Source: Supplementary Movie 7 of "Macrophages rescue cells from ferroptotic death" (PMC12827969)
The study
The authors induce ferroptosis (iron-dependent death with lipid peroxidation) in human cancer cell lines, mainly by a short pretreatment with the GPX4 inhibitor RSL3, then add macrophages and test whether and how their presence affects the treated cells.

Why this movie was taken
It is the RSL3 plus macrophages condition of an IncuCyte live-imaging set on BeWo human choriocarcinoma cells; companion movies show RSL3 alone, RSL3 with the ferroptosis inhibitor ferrostatin-1, and untreated controls. BeWo cells were given RSL3 for 1 h (500 nM in the general protocol) and washed; macrophages were then added, defining time 0. Red: CellTrace dye loaded into the macrophages beforehand (probably THP-1-derived; not stated for this movie). BeWo cells carry no stated dye and are seen in transmitted light. It marks cell origin, not death. Single panel, field 1.75 x 1.29 mm, scale bar 400 µm. The printed clock runs from 0 to 25 h 30 min; frame interval not stated.

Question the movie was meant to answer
After RSL3 pretreatment, what happens over about a day to the BeWo cells' shape, membrane and number, and to the position and behaviour of the added macrophages?

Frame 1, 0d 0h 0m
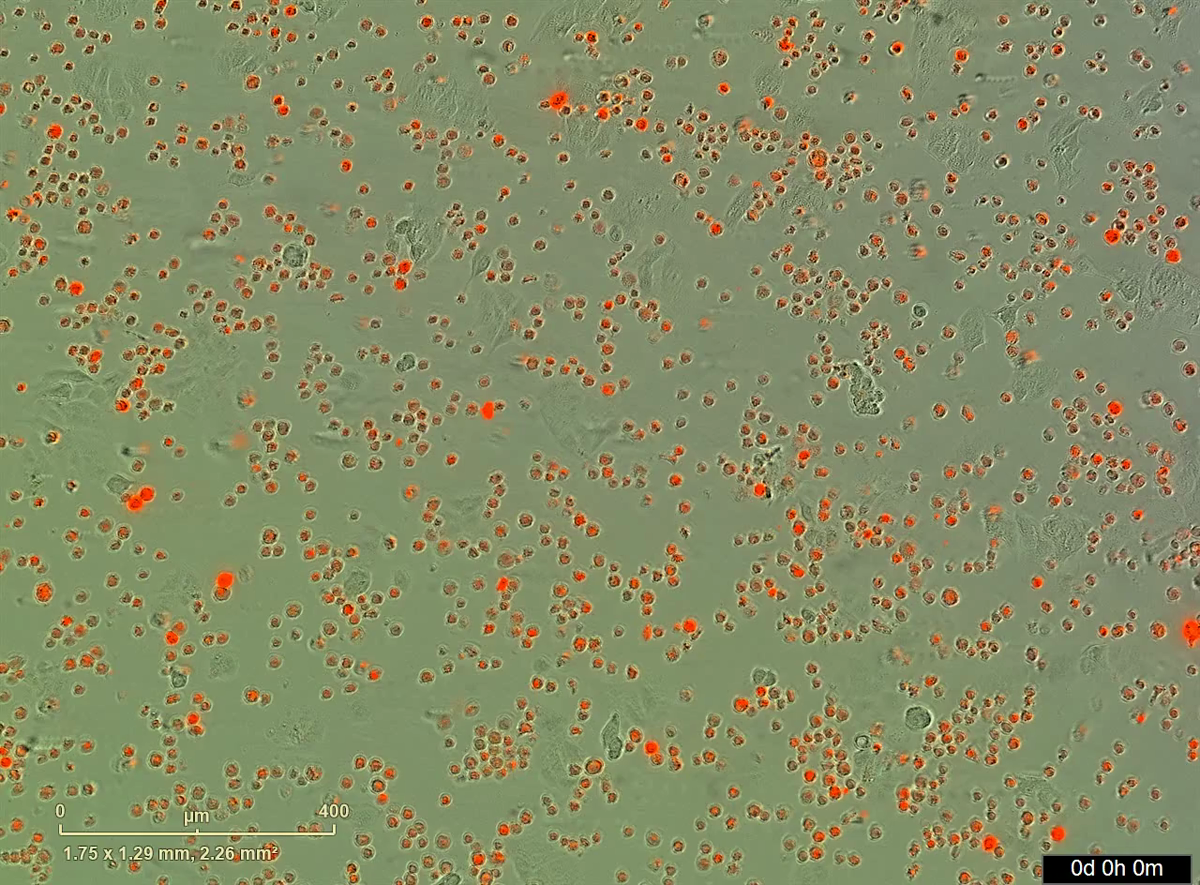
BeWo trophoblast-like cancer cells share this dish with newly added macrophages. BeWo cells normally spread as flat, adherent sheets and rely on GPX4, which uses glutathione to reduce phospholipid hydroperoxides in their membranes. RSL3 inhibits GPX4 covalently, so the block can outlast the wash; iron-driven lipid peroxidation may then spread until the membrane fails and the cell swells or balloons. Macrophages could engulf the dying cells, worsen the damage, or protect cells not yet committed to death, and the experiment probes which of these happens.

At time 0 most BeWo cells look attached and intact: they lie as thin, faint, unlabelled patches, singly or in small islands with bare substrate between them. A few are already rounded, granular or clumped. These may be early RSL3 casualties, loosely attached cells or debris, and one frame cannot tell.

The macrophages, identified by CellTrace, far outnumber the visible BeWo cells. They are small, round and scattered over both BeWo cells and bare substrate, with no obvious preference, as expected of cells that have just settled; a few blurred ones are probably still afloat. Their uneven brightness probably reflects unequal dye loading, and overlap with a BeWo cell does not yet mean contact or engulfment.

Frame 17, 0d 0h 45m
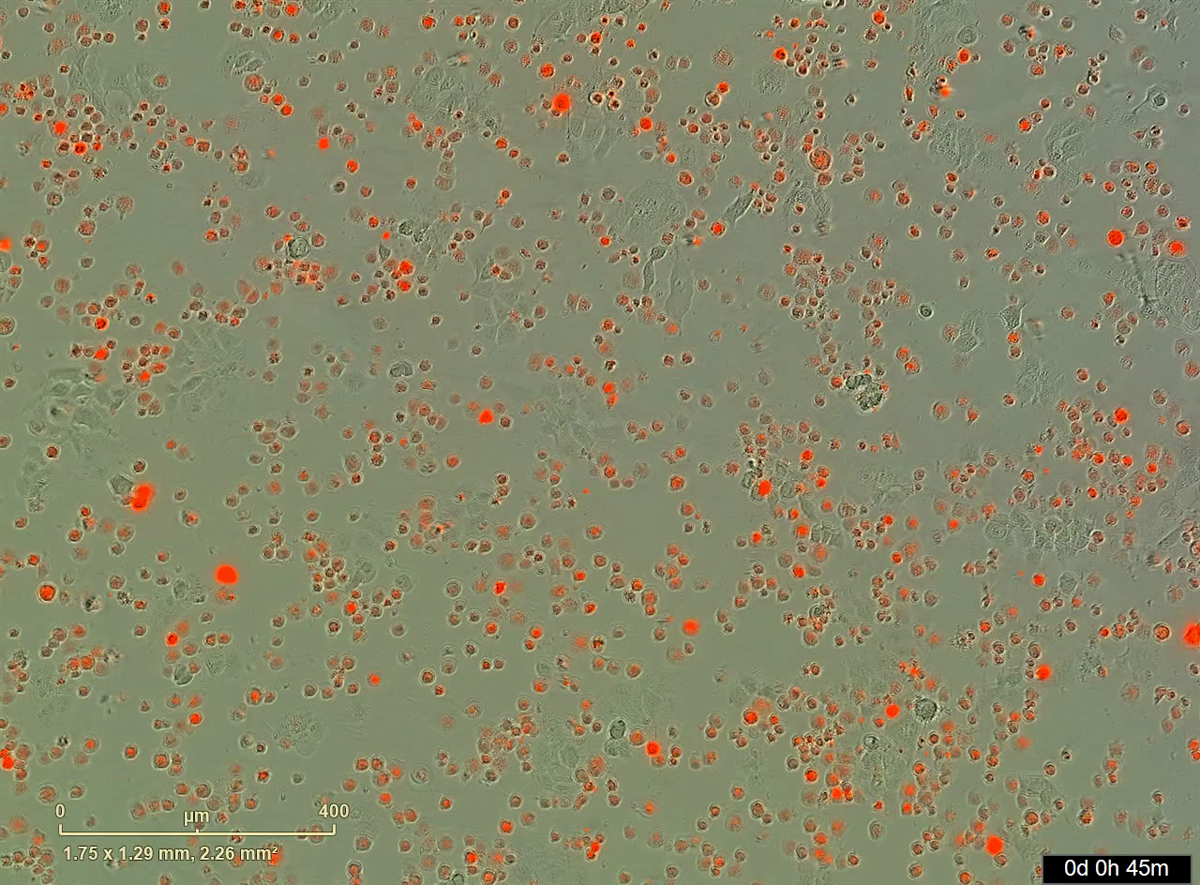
The macrophages are moving from settling to adhesion. The smeared, floating cells seen at time 0 are mostly gone, and many CellTrace-positive cells now look broader, paler and less sharply rimmed, as expected if integrin contacts and actin are starting to flatten them. A small focus shift could mimic part of this. Most remain round and near where they landed, so there is no clear recruitment to BeWo cells; the few clustered beside a large rounded BeWo cell were largely there already.

One BeWo patch above the centre is already changing. It lay flat at time 0 and now has a smooth, rounded, transparent outline roughly 85 µm across, with granules gathered inside. That is probably early swelling, as water enters a cell whose membrane leaks ions. Elsewhere BeWo cells stay attached in their islands, with no general loss. In the left-hand island individual cell bodies and borders stand out where the sheet looked smooth before; this could be thickening or focus, so it is not yet evidence of ferroptosis. Engulfment is not evident.

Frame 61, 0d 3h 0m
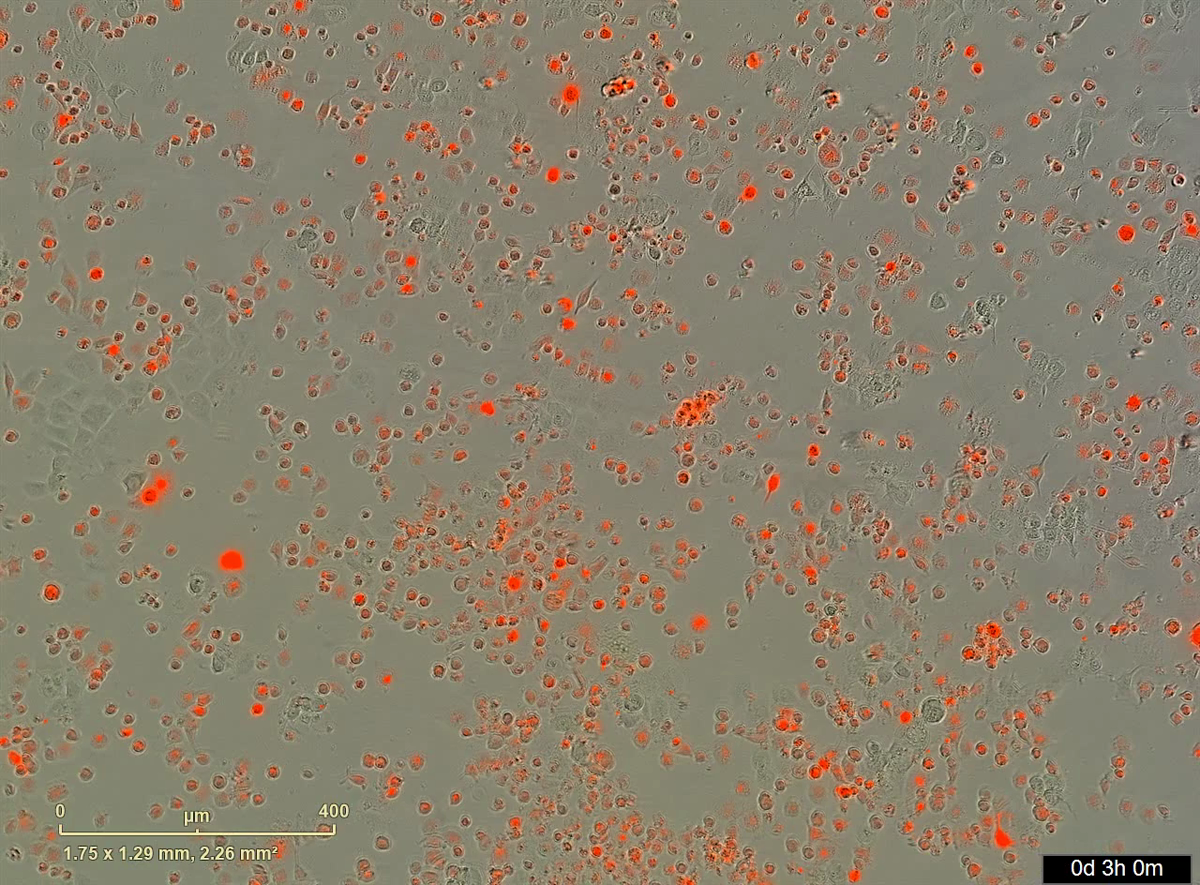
The swelling BeWo cell above the centre has become a clear balloon. At 1 h 30 min it is a transparent sphere about 55 µm wide with its granular contents pushed to one side, and at 3 h it is still there, slightly smaller, with macrophages crowded against its lower pole. In other cells treated with RSL3, rounding and a single swelling bleb precede membrane breakdown, because nanopores let water in (PMC8167089), so this cell probably shows that stage. Ballooning is not widespread. The left BeWo island remains flat with clear polygonal borders, which weakens my earlier suggestion of early damage there, while a few patches elsewhere look more granular and rounded.

Macrophages changed both shape and distribution, probably for different reasons. Through 2 h 15 min most stayed near where they landed. By 3 h more are elongated, some with a tail, as expected when actin-driven protrusion and adhesion polarize a crawling cell. Between 2 h 15 min and 3 h the lower centre gained more than half again as many CellTrace-positive cells, while numbers elsewhere barely fell. Crawling at about 1 µm/min could not easily do this, so loosely attached or floating cells were probably carried in by fluid or plate movement. This is not good evidence of chemotaxis, and definite engulfment is not evident.

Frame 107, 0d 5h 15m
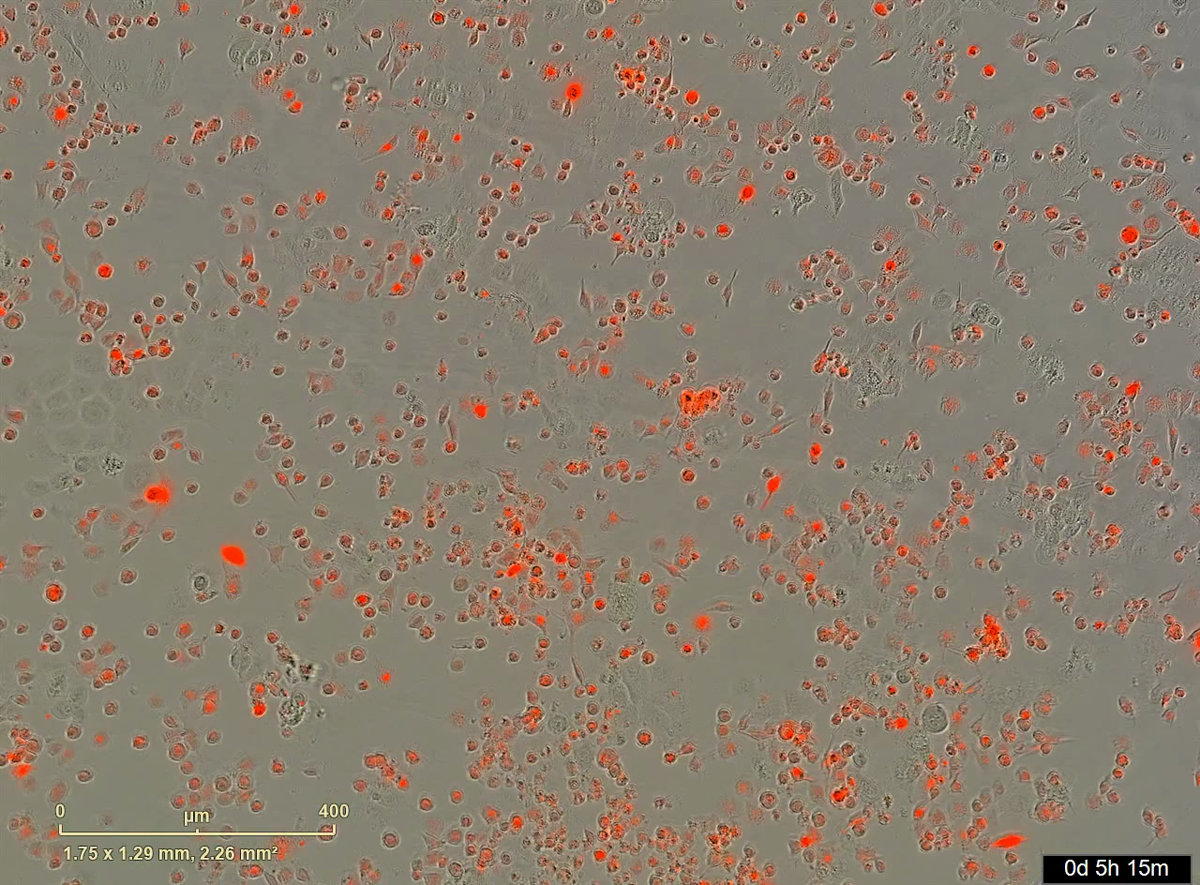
The macrophages are now anchoring and polarizing. After the abrupt rearrangement by 3 h, most keep their neighbours through 5 h 15 min, which supports passive delivery of loosely attached cells followed by firmer adhesion. More CellTrace-positive cells become spindle-shaped with thin tails, probably as actin drives a leading edge while the rear stays attached. Many remain round, and the compact central clump persists, so the response is uneven.

BeWo cells are also diverging. The left island still has broad, flat cells with clear polygonal borders, although a granular, rounded body now sits at its lower margin. Several smaller patches elsewhere are coarse and granular. Above the central clump, the ballooned BeWo cell keeps its transparent envelope of roughly 45 µm and its granular contents at one pole, with macrophages still close around it. The envelope has therefore lasted more than three hours without visibly collapsing, and the macrophages beside it neither remove it nor clearly enter it. It was already swelling before they crowded there, so their arrival did not start the damage. Whether contact changes the survival of other BeWo cells is not shown.

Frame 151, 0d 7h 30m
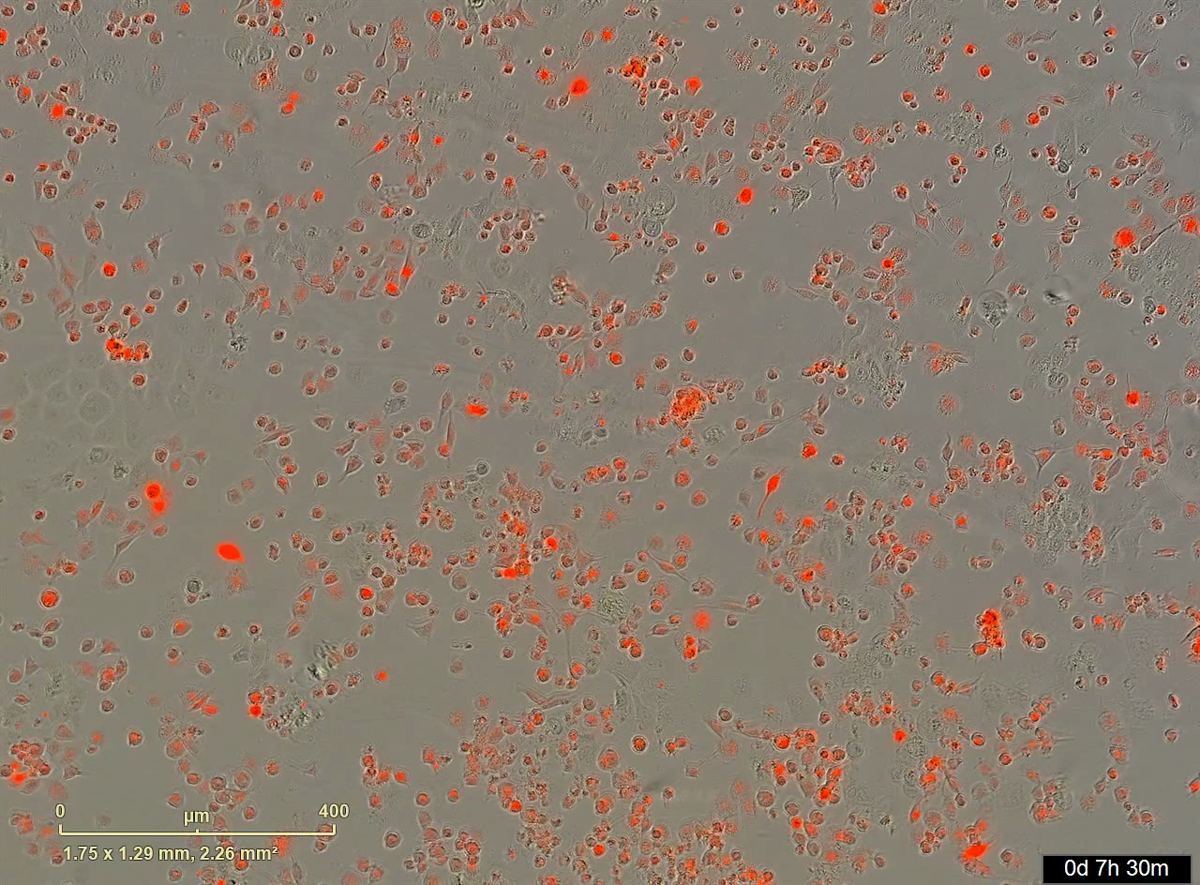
Two BeWo cells now show swelling, and in one of them the membrane probably fails. In the upper right, a rounded granular body lifts a clear, smooth dome by 6 h that reaches about 45 µm by 6 h 45 min, with dark contents and a trailing fibre left to one side. That is ballooning rather than simple retraction. In the lower right, the large rounded BeWo cell enlarges from about 37 µm at time 0 to about 45 by 50 µm at 6 h 45 min. By 7 h 30 min it has lost its bright rim and smooth body, leaving a thin outline around a small granular core. An intact cell that swells and then abruptly loses its optical density has probably spilled its cytosol, although no dye reports permeability here. The left island stays flat and polygonal, so BeWo cells still differ in fate.

The macrophages are adhering and polarizing more than they are travelling. Slender cells with long tails are more common, yet one bright spindle-shaped CellTrace-positive cell hardly shifts in over two hours, so its rear is probably anchored. The compact central clump opens slightly as its cells spread. Macrophages border both swollen BeWo cells without visible engulfment, and there is still no field-wide recruitment.

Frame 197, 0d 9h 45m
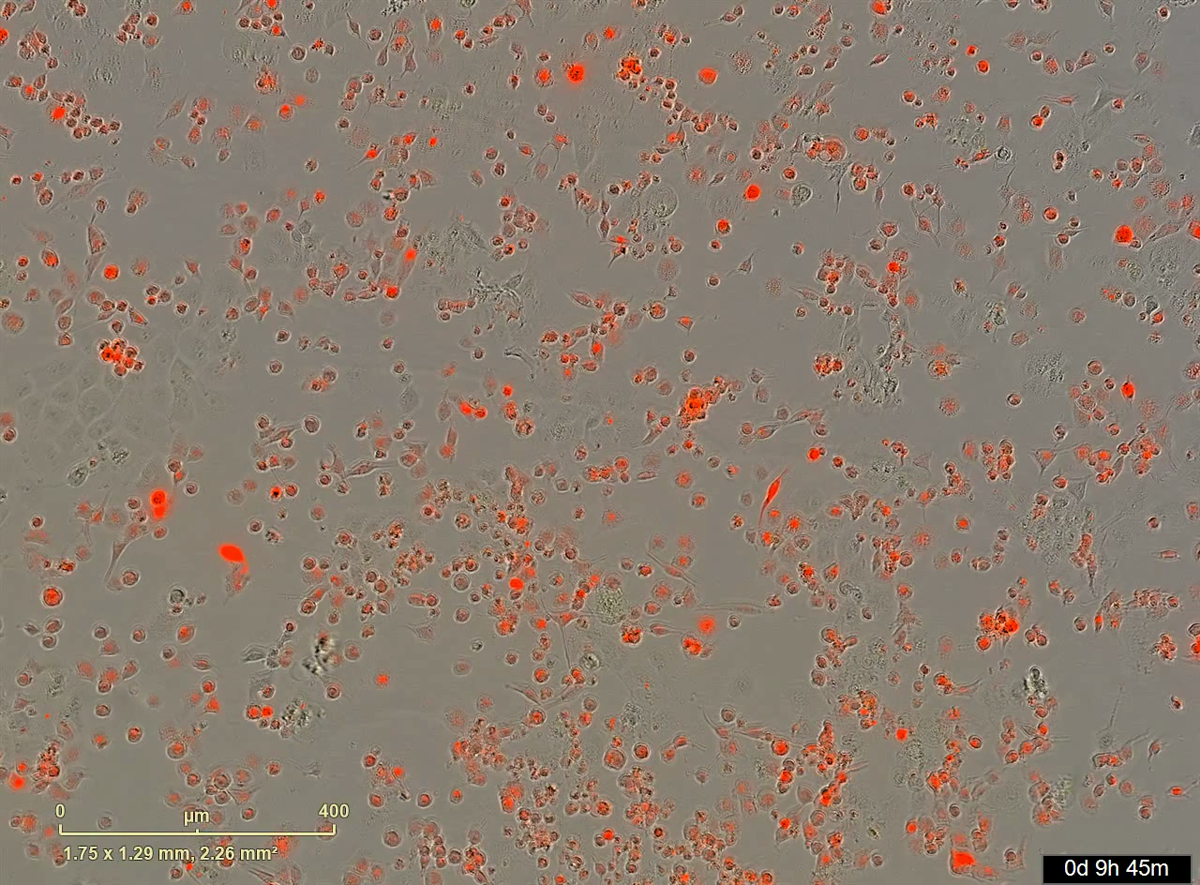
The ballooned BeWo cell in the upper right collapses. Its thin dome is still traceable at 9 h, but by 9 h 45 min the envelope has all but gone and only a shrunken granular remnant stays on the substrate. The most likely reading is that the blister burst or deflated after its membrane became leaky, so swelling followed by collapse took about four hours in this cell. The lower-right cell that lost its density earlier persists as a faint, granular ghost. By contrast, the left island stays flat and polygonal, so its cells have either escaped lethal peroxidation or not yet reached it.

A dark clump new to the lower right, and shifting granular material above the centre, probably include detached dead-cell remains, and they need not be fresh local deaths.

Macrophages reorganize mostly over short distances. The central clump opens further as its CellTrace-positive cells separate, while a small group beside the left island compacts, consistent with adhesion remodelling and local crawling. The bright spindle-shaped macrophage again barely moves. Several macrophages border granular BeWo material, but neither visible clearance nor protection of BeWo cells can be attributed to them.

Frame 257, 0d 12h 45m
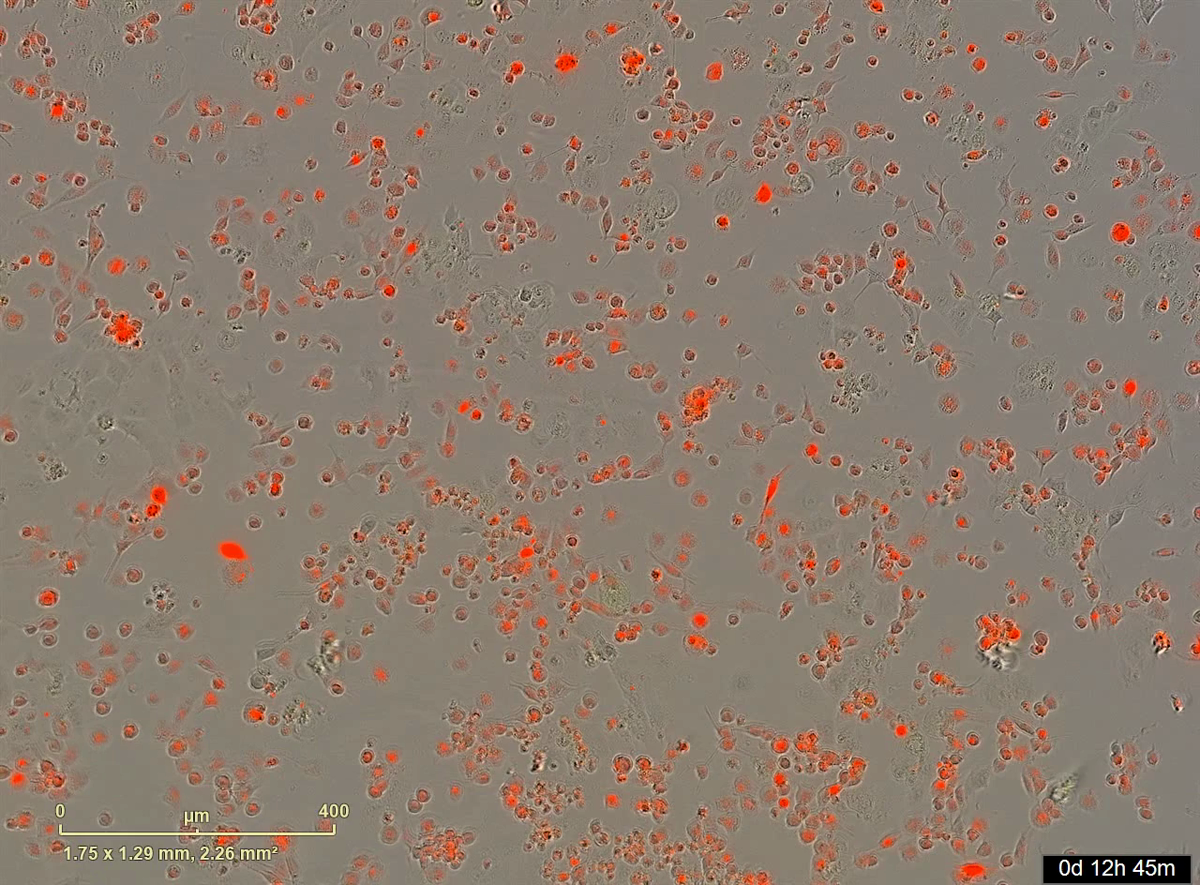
The left BeWo island, the most intact-looking until now, is losing its sheet organization. Its cells still show broad, flat outlines around 11 h, but by 12 h 45 min many polygonal borders have faded. One cell has become a ring of coarse granules around a clear centre, and a curved free edge starts at a granular body near the lower margin, where the sheet is pulling back. Delayed lipid peroxidation could weaken membranes and junctions in this way; contraction by surviving cells could contribute. Few macrophages lie on the island, so its change does not require a visible macrophage swarm.

Above and left of the centre, another BeWo body balloons. Dark, coarse material seen there at 11 h 15 min becomes a rounded body about 60 µm across at 12 h, with a clear bulge spreading from it by 12 h 45 min. Swelling is therefore still starting in new cells half a day after the RSL3 pulse.

Macrophages still reorganize locally: the CellTrace-positive group beside the island tightens into a rosette, while the bright spindle-shaped cell stays anchored. In the lower right, a dark clump reaches a macrophage cluster that has hardly moved, so the clump probably drifted there. It may be captured now, but uptake is not shown.

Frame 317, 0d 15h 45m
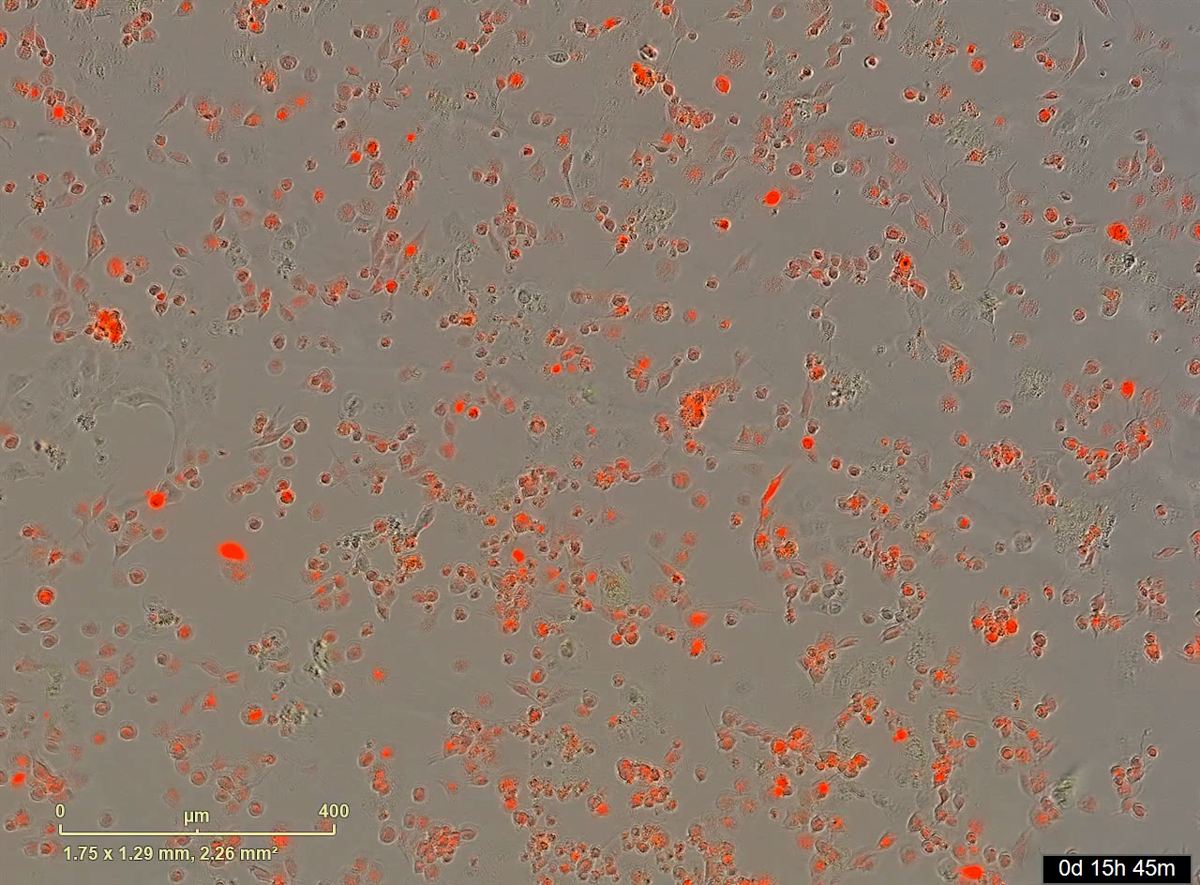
The left BeWo island is retracting at its lower margin. The curved free edge that had formed by 12 h 45 min now borders an open bay, with a thin strand running toward a bright CellTrace-positive macrophage. A concave edge held between anchor points suggests actomyosin tension acting where some adhesions have failed. The bay is not entirely empty: small granular remnants stay where cells had been, so some were probably lost rather than pulled aside. The edge changes little after about 14 h 15 min, so part of the island is still attached and mechanically coherent. Peroxidation damage could weaken adhesions, but surviving cells can also pull a sheet open.

Above and left of the centre, the ballooned BeWo body keeps expanding, its transparent envelope reaching about 85 µm by 15 h around a dark core. Thus one cell swells while the nearby sheet contracts, and the two should not be read as a single process.

The dark clump beside the lower-right macrophages is gone by 13 h 30 min while those cells stay put, so it probably drifted away, arguing against my suggestion of capture. The rosette beside the island persists, and the spindle-shaped macrophage remains anchored; neither shows uptake.

